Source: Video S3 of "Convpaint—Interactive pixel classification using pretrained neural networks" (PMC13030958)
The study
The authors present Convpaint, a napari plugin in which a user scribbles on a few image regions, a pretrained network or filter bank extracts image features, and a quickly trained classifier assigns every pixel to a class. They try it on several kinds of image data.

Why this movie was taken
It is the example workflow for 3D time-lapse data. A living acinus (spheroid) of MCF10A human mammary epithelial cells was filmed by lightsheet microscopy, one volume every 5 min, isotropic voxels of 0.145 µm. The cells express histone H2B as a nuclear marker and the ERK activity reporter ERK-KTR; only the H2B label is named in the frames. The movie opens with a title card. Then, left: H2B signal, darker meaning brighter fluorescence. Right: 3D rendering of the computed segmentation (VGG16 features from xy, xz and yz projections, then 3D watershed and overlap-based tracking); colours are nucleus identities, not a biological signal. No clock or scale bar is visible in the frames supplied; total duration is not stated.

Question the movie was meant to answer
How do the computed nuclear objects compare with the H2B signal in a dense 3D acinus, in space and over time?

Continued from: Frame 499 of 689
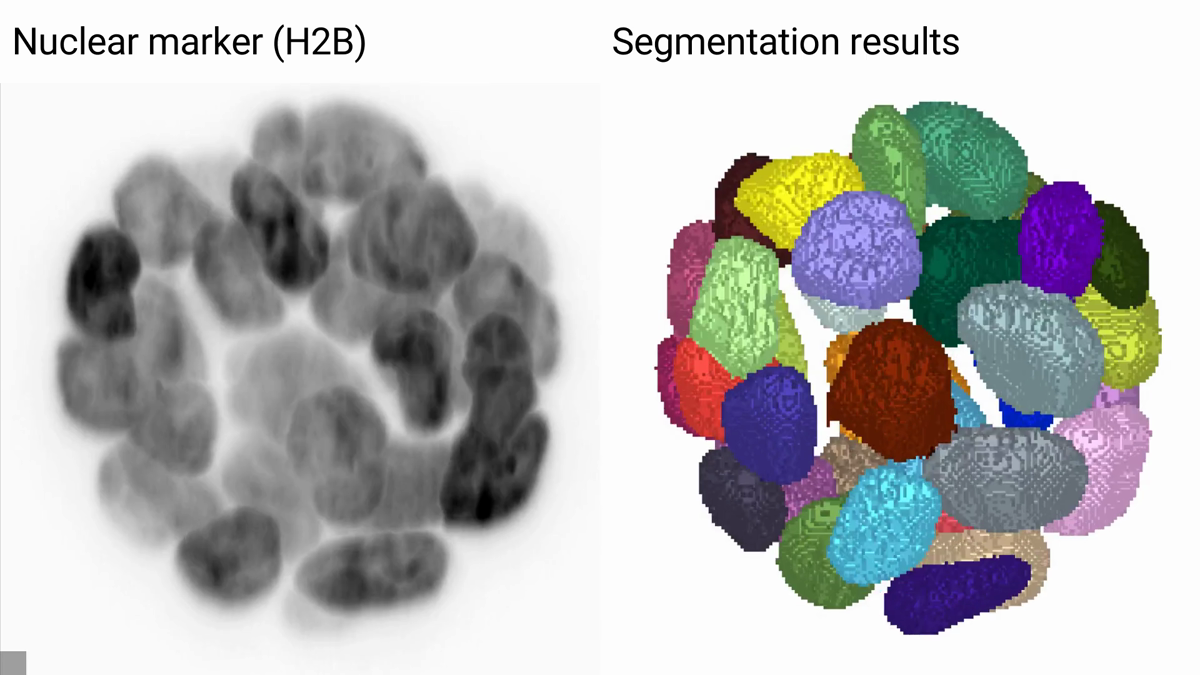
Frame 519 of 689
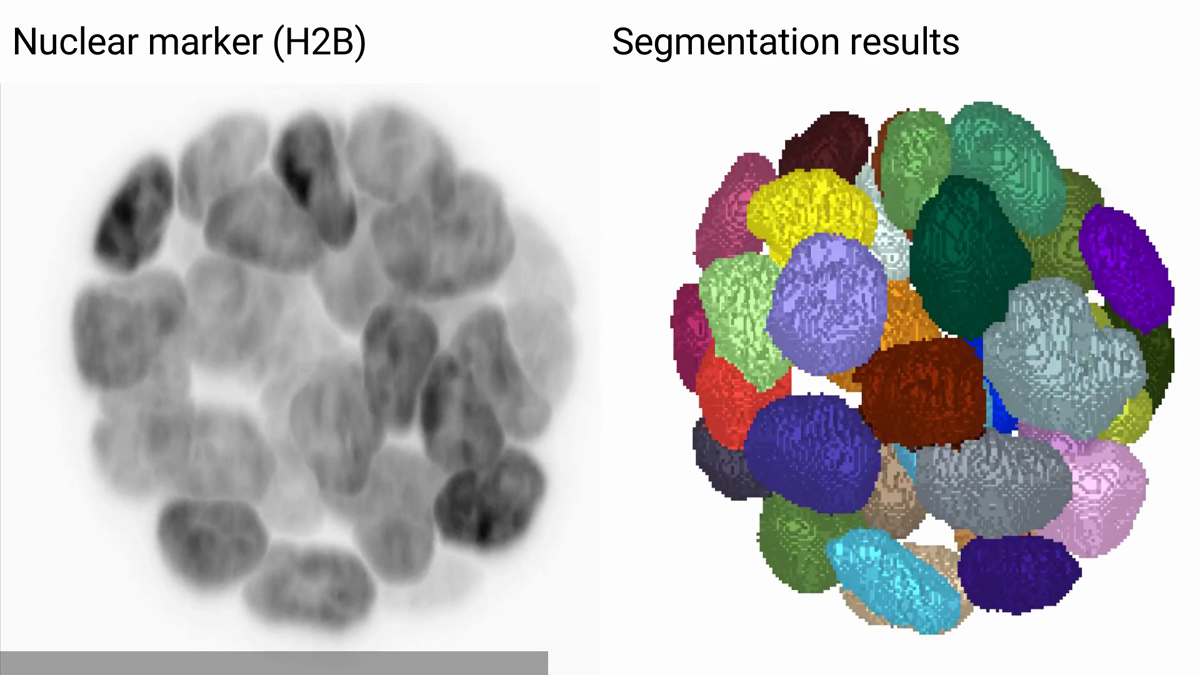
The acinus is now playing forward in time, and its cells slide past one another while the shell keeps its size. The rim and far wall drift clockwise together: the brightest nucleus, on the flank, climbs toward the top by roughly 6 µm, and a far-wall nucleus at the base slips about as far toward that same flank. The near wall does not share this turn. A dim nucleus at the base passes in front of the far-wall one in the reverse direction, a large one on the near face slides down by about 5 µm, and others barely move. This favours partial collective turning plus neighbour exchange, probably powered by actomyosin crawling against matrix and neighbours.

The stacked bright nuclei separate side by side. The lowest, notched one stays compact, supporting a single nucleus. H2B fades by about a sixth over the whole ball, so paling of any one nucleus here says little about its chromatin. Most visible objects keep their identities, as small steps would allow. One near-wall object widens and becomes deeply notched, either from nuclear lobing or fusion with a neighbour; overlapping H2B cannot decide. No clear mitosis or apoptotic fragmentation appears.

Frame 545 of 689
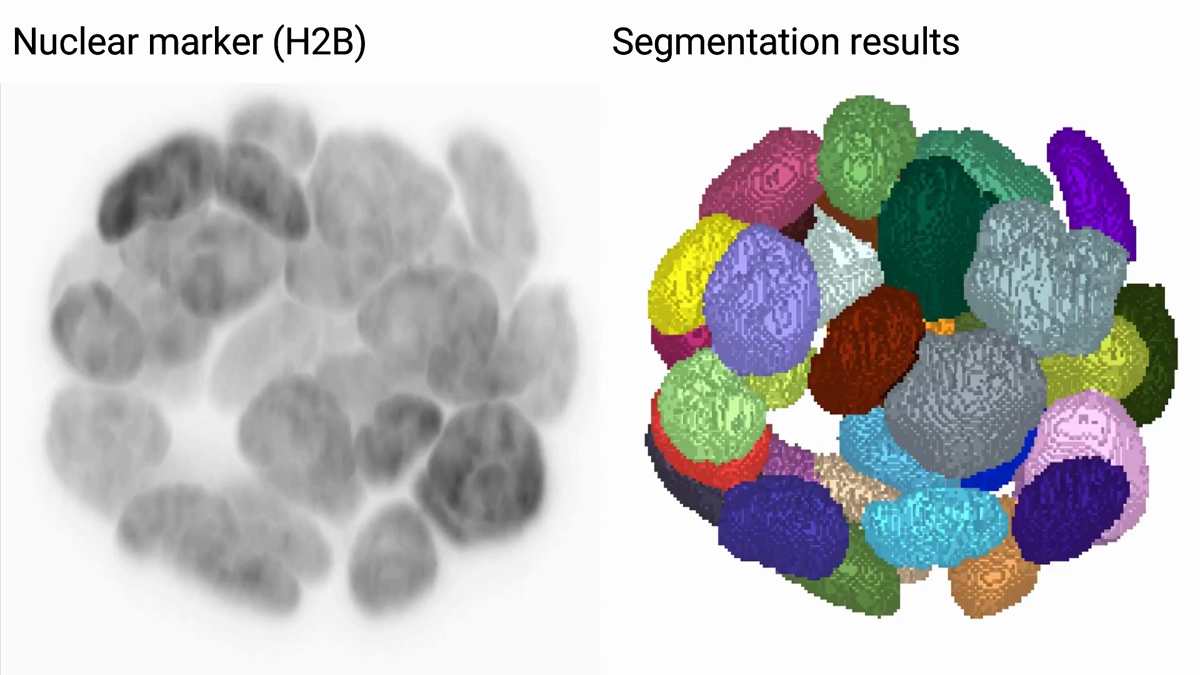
The acinus shears within itself: its near wall now circulates as one counter-clockwise current. Nuclei move down one flank, across the base and up the other, by roughly 5 to 9 µm, turning about 15 to 20 degrees around the middle of the ball. The clockwise drift of the rim and far wall breaks up. The brightest nucleus and a far-wall one at the base still go clockwise, but others stall or turn back. The two walls therefore take turns at moving more than they counter-rotate at the same time. Their cells probably crawl under different local polarity while junctions hold the shell together, since the ball barely changes size.

The brightest flank nucleus climbs further and becomes long and curved, probably because the cell flattens along the wall, although a changed viewing angle could contribute. Its paling is shared by the rest of the ball, so it points to bleaching or display scaling rather than looser chromatin. The dark stack disperses as its members move apart.

The notched near-wall object abruptly smooths, then is notched again, without splitting. That favours an unstable boundary with a neighbour over division, though reversible nuclear deformation remains possible. Many identities persist despite the crossing paths, and no clear mitosis or apoptotic fragmentation appears.

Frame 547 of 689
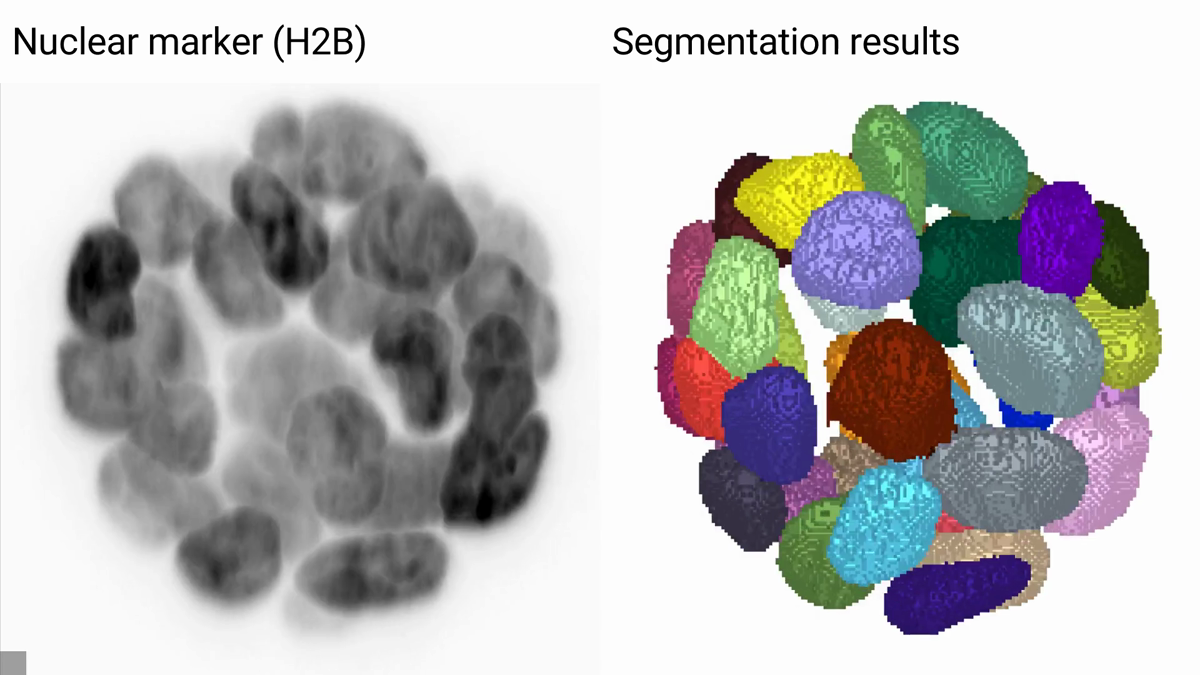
The cells have not suddenly rearranged: the recording has restarted, with its progress bar back at the beginning and the acinus as it was before this run. The brightest nucleus is compact again and back low on the flank, the dark wall nuclei are stacked again, and the bent nucleus with coarse chromatin has returned. Dispersed neighbours would not retrace their paths together this abruptly.

The return allows start and end to be compared directly. Many near-wall nuclei were carried counter-clockwise, down one flank and across the base, by roughly 4 to 12 µm, while the brightest nucleus and some other rim and far-wall nuclei went about 10 µm clockwise. Opposite net displacements of whole groups point to collective currents rather than local jostling. The ball's diameter grew by only about 3%, so cells probably exchanged neighbours without the epithelium opening or growing much.

The near-wall object that ended broad and notched starts as a smooth oval, so its indentation developed during the run, through nuclear deformation or a shifting boundary. Most recognisable identities appear at both ends, with no clear division or death.

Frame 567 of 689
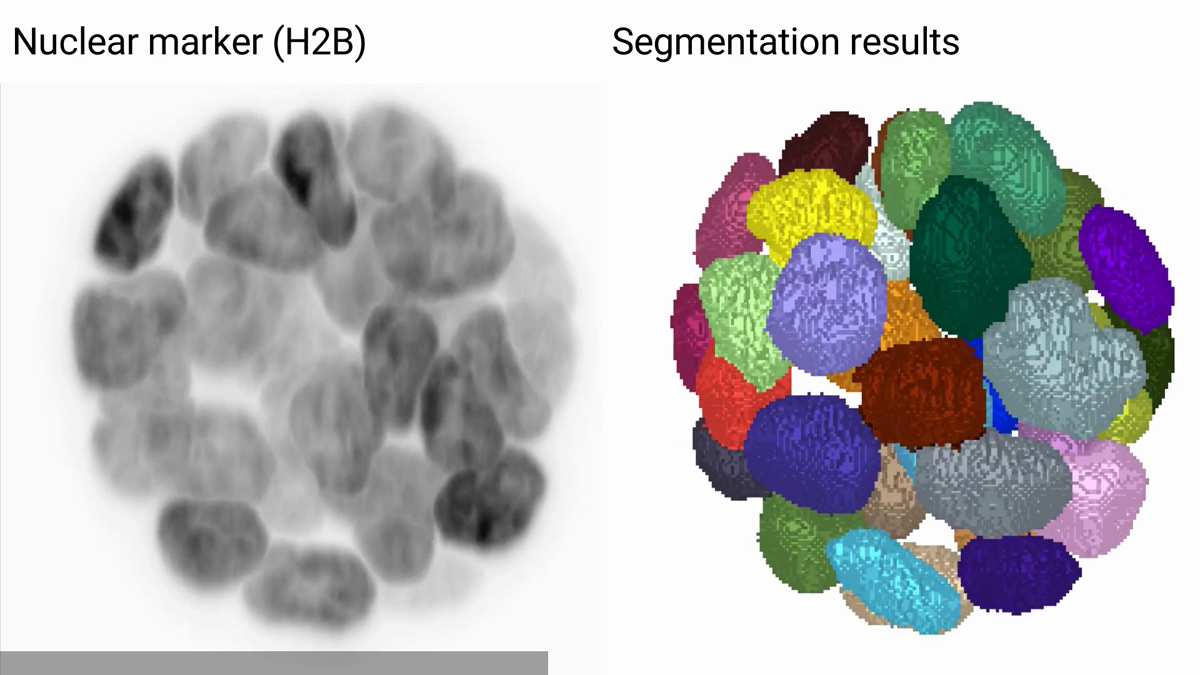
The acinus repeats the recording, so this is the same migration seen again. Its rim and far wall turn clockwise together: the brightest nucleus climbs the flank by about 7 µm, losing its notch and becoming slender, probably as its cell stretches along the surface. Nearer nuclei on that flank slide down, and at the base a near nucleus moves about 5 µm opposite to a far-wall one passing behind it.

A rigid turn about an oblique axis could also send opposite walls in opposite directions, but it should carry central near-wall nuclei farthest, and these barely move. Cells therefore probably slip past one another. The near wall's climb up the other flank, seen late in the previous pass, has not begun by this stage: a nucleus there instead moves outward and down.

The object that becomes notched first gains a sudden side lobe, then a cleft. Its enlargement beside an increasingly hidden neighbour makes a shifted boundary plausible, though flattening or reorientation remains possible. No clear division or death appears.

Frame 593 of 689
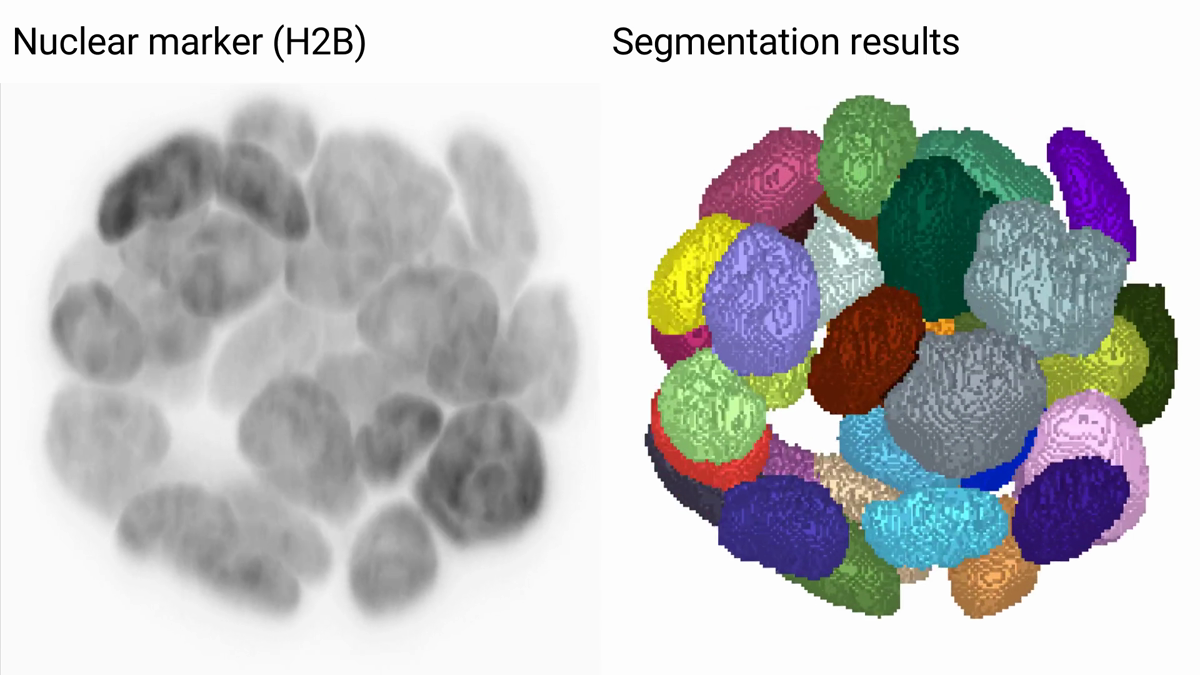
The acinus keeps circulating without breaking up, and its near wall now forms a fairly complete counter-clockwise current: nuclei descend one flank, cross the base and climb the opposite flank, moving about 6 to 9 µm.

Two central near-wall nuclei, almost still in the first part of the run, now also rise about 6 to 7 µm while far-wall nuclei pass downward behind them. A tilt of the whole acinus could add to this, but it explains little: the best single rigid turn, with depths guessed from a sphere, still leaves about four-fifths of the nuclear movement unaccounted for. The brightest flank nucleus arcs clockwise as a nearer neighbour slides past it the other way, and approaches another dark nucleus end to end. Cells are probably crawling collectively while junctions remodel, with the near wall setting off after the rim and far wall have slowed.

The cleft in the large near-wall object disappears, then returns abruptly without splitting. Overlapping H2B outlines there make an unstable boundary between neighbours more plausible than division. No clear mitosis or apoptotic fragmentation appears.

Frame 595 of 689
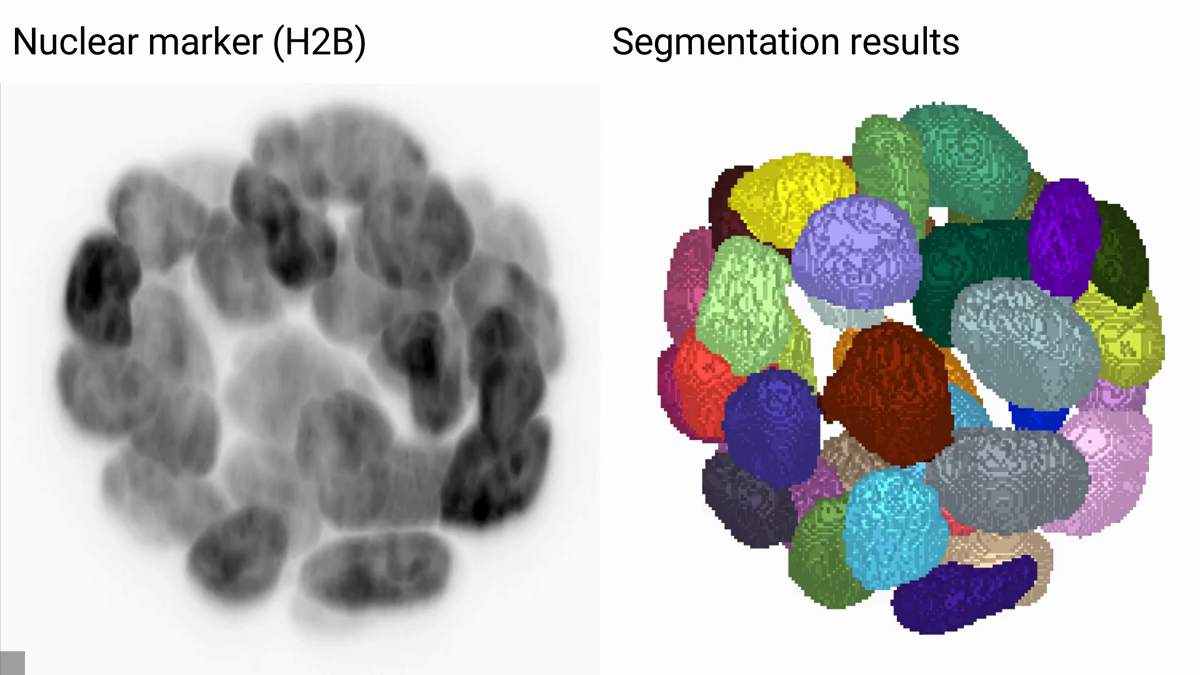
The cells have not jumped back: the recording restarts again, with the brightest flank nucleus low and compact and the dark wall nuclei stacked as at the earlier start.

Comparing end with start strengthens the case for cells slipping past one another. Over the run, near-wall nuclei circulate counter-clockwise around a point toward the brightest nucleus's flank, while central ones rise. A rigid acinus turning that way should carry this flank's rim downward, yet the brightest nucleus climbs about 10 µm as nearer neighbours descend. No single rigid turn, with depth guessed from a sphere, removes more than a small part of these displacements. Oppositely polarised cells crawling while their junctions remodel remain the likelier cause.

H2B in the whole ball is about a third weaker at the end than at the start, in bright and pale nuclei alike, so bleaching or display scaling probably explains most of the brightest nucleus's paling. The notched object is a smooth oval again only because of the restart, not recovery. No clear division or death separates the two states.

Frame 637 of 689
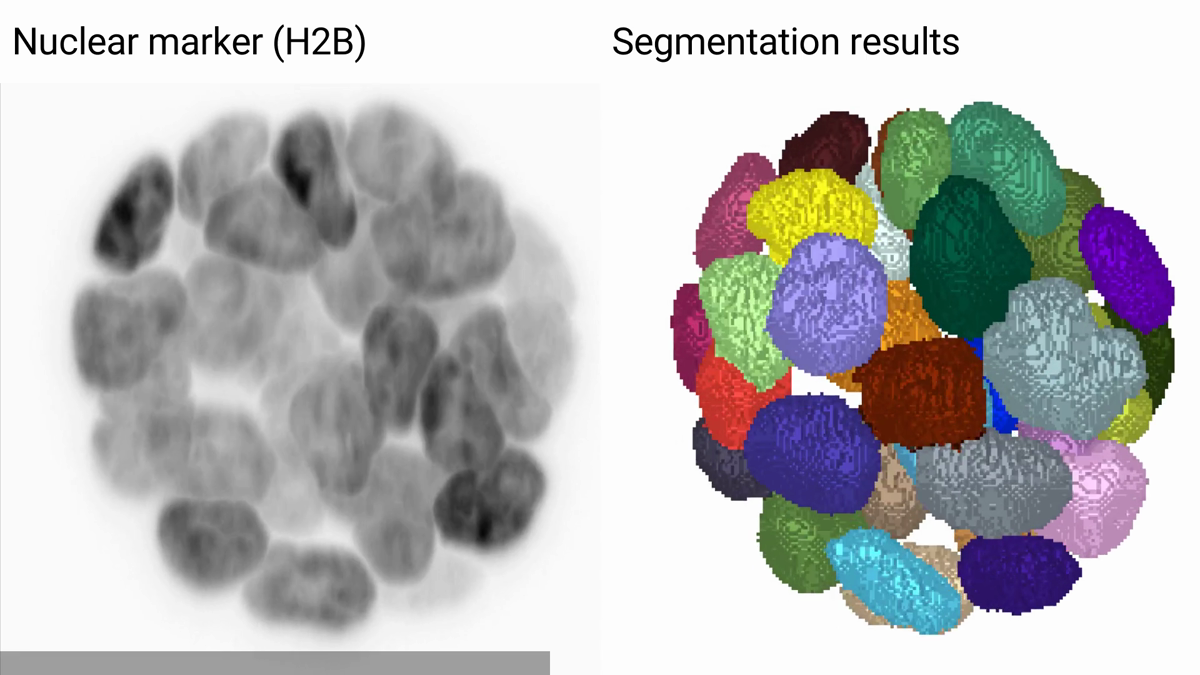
The acinus replays the start of the same migration at half speed, and its rim and far wall form an almost complete clockwise stream. Nuclei climb the flank with the brightest one, cross the top, descend the opposite flank and slip back along the base, by roughly 6 to 10 µm. The near wall shares no common turn yet: most of its nuclei move little, though one slides down about 5 µm. A near-wall nucleus at the base passes against the stream. Another there swings about 8 µm outward, then returns and flattens as it turns, while the rim keeps moving steadily. Rigid tumbling cannot produce such a reversal, so this cell probably repolarised or was dragged by opposing neighbours.

Near-wall nuclei are mostly dim and far-wall ones bright, which fits imaging depth as a main cause of the H2B differences.

The notched object gains its lobes only in the second half of this stretch. Brighter deeper nuclei overlie it in H2B, so blurred signal may distort this boundary. No clear division or death appears.

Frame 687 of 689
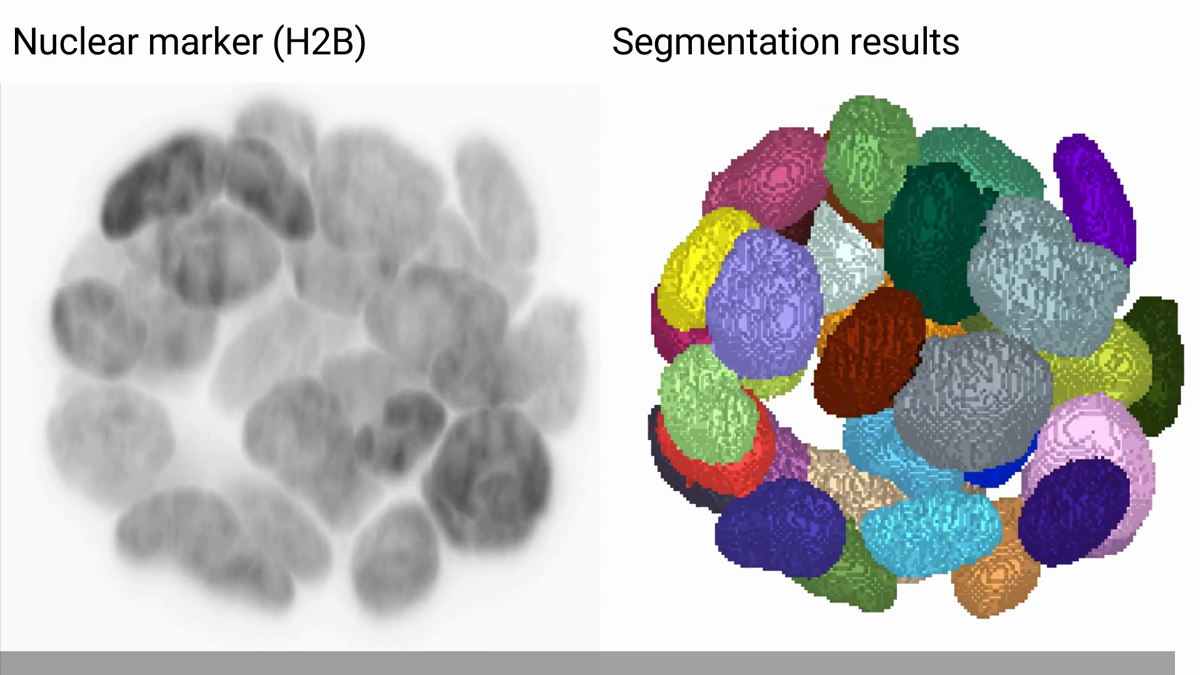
Near-wall cells keep flowing counter-clockwise through the later part of the run. Nuclei descend one flank, cross the base and climb the other by about 5 to 10 µm, and a far-wall nucleus sinks roughly 6 µm behind two that rise. The brightest nucleus still climbs the opposite way, but the dark nucleus near the top moves toward it until they nearly meet end to end, and a rim nucleus on the rising flank climbs with the near wall. The "almost complete" clockwise stream in my last note therefore does not last, and local crawling and neighbour exchange probably accompany any tumbling.

The acinus becomes slightly broader and less smooth in outline, without breaking apart. The large, ringed H2B profile low on the rising flank is two nuclei in line, one crossing the other, not newly condensed chromatin. The lobed object becomes smooth, then re-forms clefts in other places, favouring an unstable segmentation boundary over real nuclear lobing. I see no clear mitosis or apoptotic fragmentation; most identities persist while the cells rearrange.

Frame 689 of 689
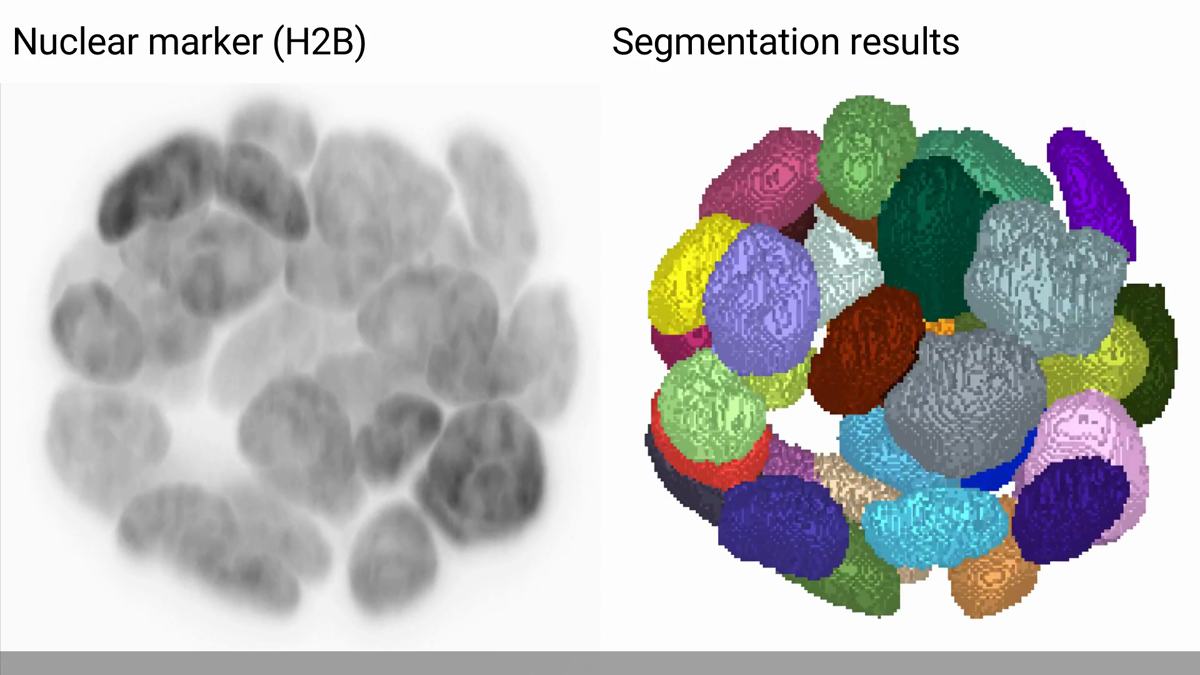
The acinus barely changes in these last moments: its cells only creep on, with most nuclei moving about half a micrometre or less. The shifts are unequal but fit the near-wall current already described: several upper nuclei edge one way, those at the base edge the other, and the two nuclei in line low on the rising flank inch upward. This is too little to separate collective crawling from slight tumbling. It does show why overlap works for tracking, because each visible nucleus still covers nearly all of its former place and keeps its identity, even where neighbours press together.

The lobed object ends still notched, as one identity. Two rounded H2B outlines overlap around its position, so a fused or poorly placed boundary remains plausible, but deeper nuclei could produce the same overlap. No division or death is evident. H2B alone leaves the lumen, cell junctions and ERK activity unresolved.

